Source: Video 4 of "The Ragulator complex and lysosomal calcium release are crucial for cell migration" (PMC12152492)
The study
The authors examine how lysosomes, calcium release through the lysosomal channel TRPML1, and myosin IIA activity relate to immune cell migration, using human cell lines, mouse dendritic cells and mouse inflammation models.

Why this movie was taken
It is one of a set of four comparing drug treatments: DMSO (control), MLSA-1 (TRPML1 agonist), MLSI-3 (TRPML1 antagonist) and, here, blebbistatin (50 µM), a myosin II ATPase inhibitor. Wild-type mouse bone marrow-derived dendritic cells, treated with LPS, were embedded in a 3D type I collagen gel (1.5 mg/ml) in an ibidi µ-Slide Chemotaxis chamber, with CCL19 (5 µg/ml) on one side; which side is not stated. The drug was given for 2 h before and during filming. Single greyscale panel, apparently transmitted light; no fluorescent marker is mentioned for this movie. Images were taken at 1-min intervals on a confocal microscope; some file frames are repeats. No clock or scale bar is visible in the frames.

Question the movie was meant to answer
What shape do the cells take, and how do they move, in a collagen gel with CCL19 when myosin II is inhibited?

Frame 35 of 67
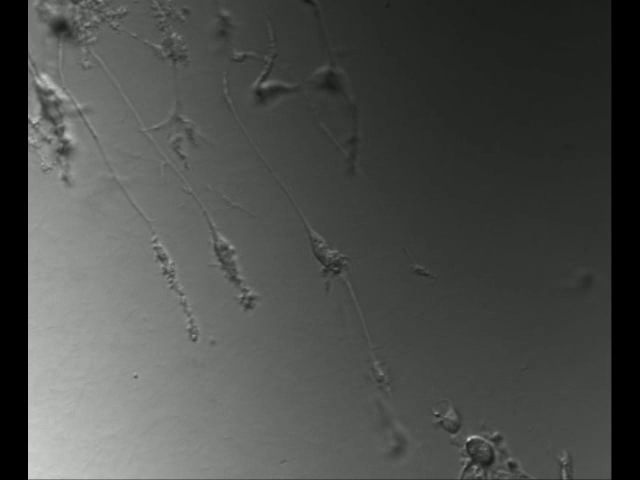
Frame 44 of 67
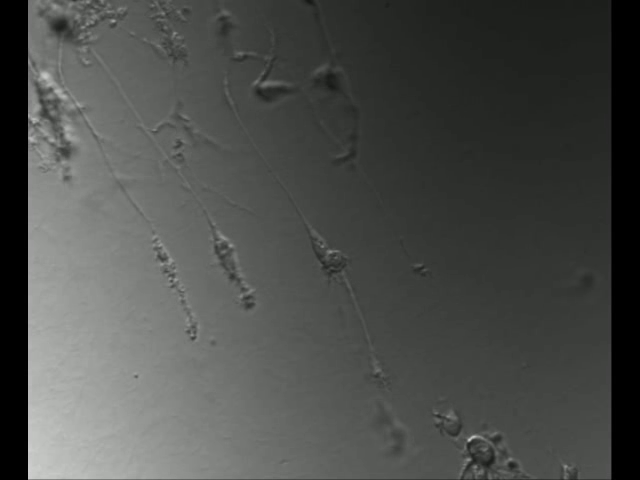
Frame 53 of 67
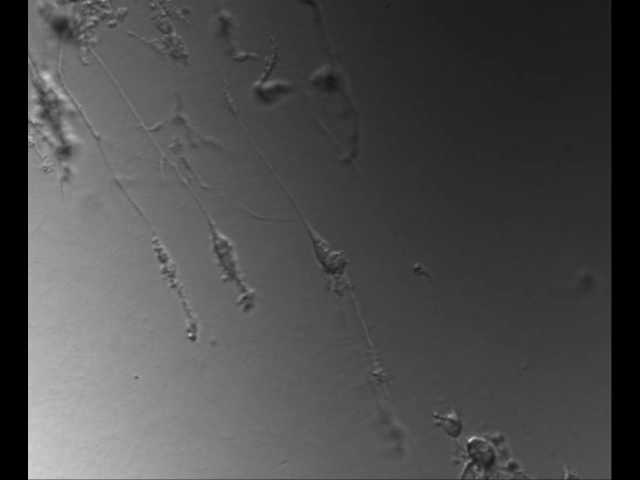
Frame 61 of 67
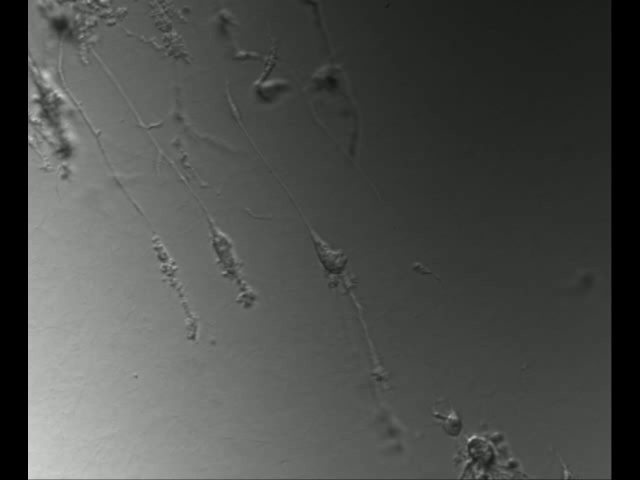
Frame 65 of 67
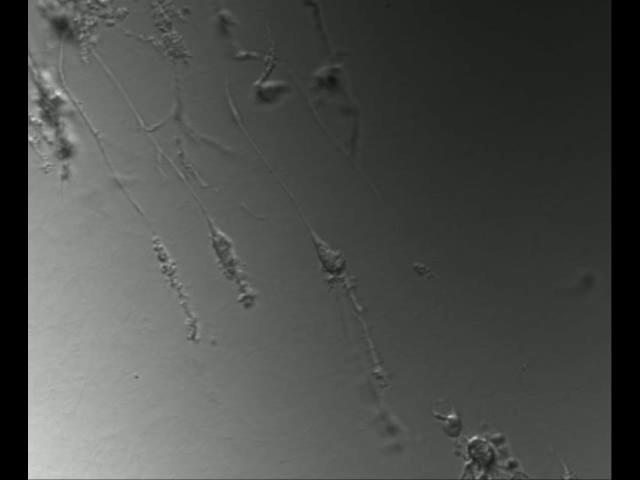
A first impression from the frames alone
A strand seems to lose its end contact but does not recoil; its swollen end then drains slowly toward the body. Seen: the strand reaches the knob early on. By frame 35 a gap opens and the end is blunt and slightly swollen. The shaft stays straight and the cell body stays put. From about frame 44 to 59 the swelling moves toward the body and the part beyond it thins. Established: a process held under tension only at its end should shorten or slacken when released. Inference: the shaft is supported along its length by entanglement, adhesion or microtubules, and the cell empties it by moving cytoplasm rather than by contraction. That would be a slow, possibly myosin-independent way to clear a rear. A focus change at the gap is the main alternative.

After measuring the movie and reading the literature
A cell tail thins slowly without snapping back
In one dendritic cell with its myosin motor blocked, a long thin tail loses visible contact with a neighbouring knob and its swollen end creeps toward the cell body, whereas one untreated cell's tail in the same paper springs back within a minute; whether the blocked cell's tail truly came free is untested.

What cannot be settled comes first: with one focal plane and no membrane dye, nobody can tell from this file whether the strand truly broke, what moved inside it, or whether myosin matters. The finding rests on one strand of one cell.

A migrating dendritic cell must pull its rear forward, usually with myosin II. Here myosin II is inhibited and a cell has a long straight strand ending at a knob beside a neighbour. The first reader saw the strand lose that contact without recoiling, and its swollen end then drain toward the body.

The link does disappear, but it fades for about ten minutes before a clear gap at frame 35. Late in the movie material shifts toward the body: the centroid moves from y 96 at frame 44 to 111 at frame 65, and the distal part fades while the proximal part brightens. By eye the kymograph shows the lower bead creeping before the gap too, but the centroid shows no net shift from frame 2 to 32, and several beads make identity uncertain. Shaft and body stay within about 2 px after frame 32. Drift is about 3 px. Neighbouring structures hold contrast at frame 35, which argues against a global focus change, but shaft contrast dips there and a local depth change remains possible.

The other movies help, though they are not matched controls because those cells migrate. In DMSO movie V6, one tail releases between two images and its tip moves about 22 µm, so recoil is visible in this assay. For most of the preceding images part of that tail is so faint that it looks broken, although it recoils only later; it does become visible again just before release. A visible gap therefore does not prove release. In V2, with the TRPML1 agonist, a knot on the tail moves toward the body with a thin line behind.

The simplest account is slow resorption of the tail end under weak contractility, perhaps leaving a thin fibre. Since no abrupt release was seen, missing recoil does not show that the shaft is held along its length; low tension or an unseen link would look the same.

The source reports elongation and near-zero speed with blebbistatin, and the authors' reply cites impaired rear retraction. The nearest paper opened, Kopf 2020, ties dendritic cell retraction to microtubules, RhoA and actomyosin. I rate this a new case of a known kind, of modest interest. Fast z-stacks with a membrane dye, then cutting tails in drug and control, would test it.

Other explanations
These overlap, so they do not sum to 100%.

1. Link not broken, only too thin to see (about 50%; compatible with the best explanation). For: in V6 much of the distal tail has contrast about 11-20 against 50-70 proximally at frames 3-12, near the noise of about 6-12, yet recoil comes only at frame 14. Against: that V6 tail became clearly visible again at frame 13, just before release, whereas the gap here never refills.

2. Strand end moves out of the focal plane (about 25% as main cause of the gap). For: largest frame change at 35, falling shaft contrast, sharpening swelling. Against: knob and stalk keep contrast; shaft contrast recovers without the gap refilling; focus alone would not shift material proximally at 50-56.

3. Real break, with the shaft held along its length by adhesion, entanglement or microtubules, the first reader's idea (about 20%). For: shaft stays straight and fixed. Against: no abrupt release seen, so stored tension was not tested; low tension under myosin inhibition explains the same.

4. Travelling beads (pearling or organelle clusters) rather than retraction (about 20%). For: several beads, present before the gap. Against: the distal part thins as the proximal part grows.

5. Drift or compression (under 3%): drift is about 3 px.

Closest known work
Nearest opened: PMC7265309 (Kopf 2020; passages read): dendritic cells retract protrusions through microtubule depolymerisation, Lfc, RhoA and actomyosin; Lfc-/- cells are elongated in collagen; on adhesive surfaces a further microtubule-dependent length control appears. Same cell type and setting; differs: no blebbistatin-treated tail release in the passages read.
PMC12152492 (source; passages read): same movie; elongation and near-zero speed reported, this event not described there.
PMC12456409 (galectin-9, 2025; passages read): cell-rear velocity lower in dendritic cells with reduced RhoA signalling; same slow-rear idea, different perturbation, no swelling described in those passages.
PMC4848558 (monocytes, 2016; passages read): ROCK inhibition gives long trailing ends; blebbistatin modestly lowers speed; blue light inactivates blebbistatin.
PMC6863396 (membrane tension and rear retraction; search entry only, not opened).
PMC7617726, PMC9950420 (migrasomes, swellings on retraction fibres; search entries only, not opened).
Left as new: only the appearance of one strand, a fading end and proximally shifting swelling without visible recoil, under blebbistatin.

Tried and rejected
Global drift and a global focus jump do not explain the late movement. The centroid test did not support net movement before the gap. Shaft arc/chord was about 1.0 throughout, but a quadratic fit is too insensitive to show tension or slack. Speed in µm was not given for this movie: no bar, and the Fig 1H stills could not be matched. V1 holds repeated frames and V2 some, so their speeds were not quantified. Other strands were checked by eye, none clear. Searches on pearling and cut neurites found no close match.

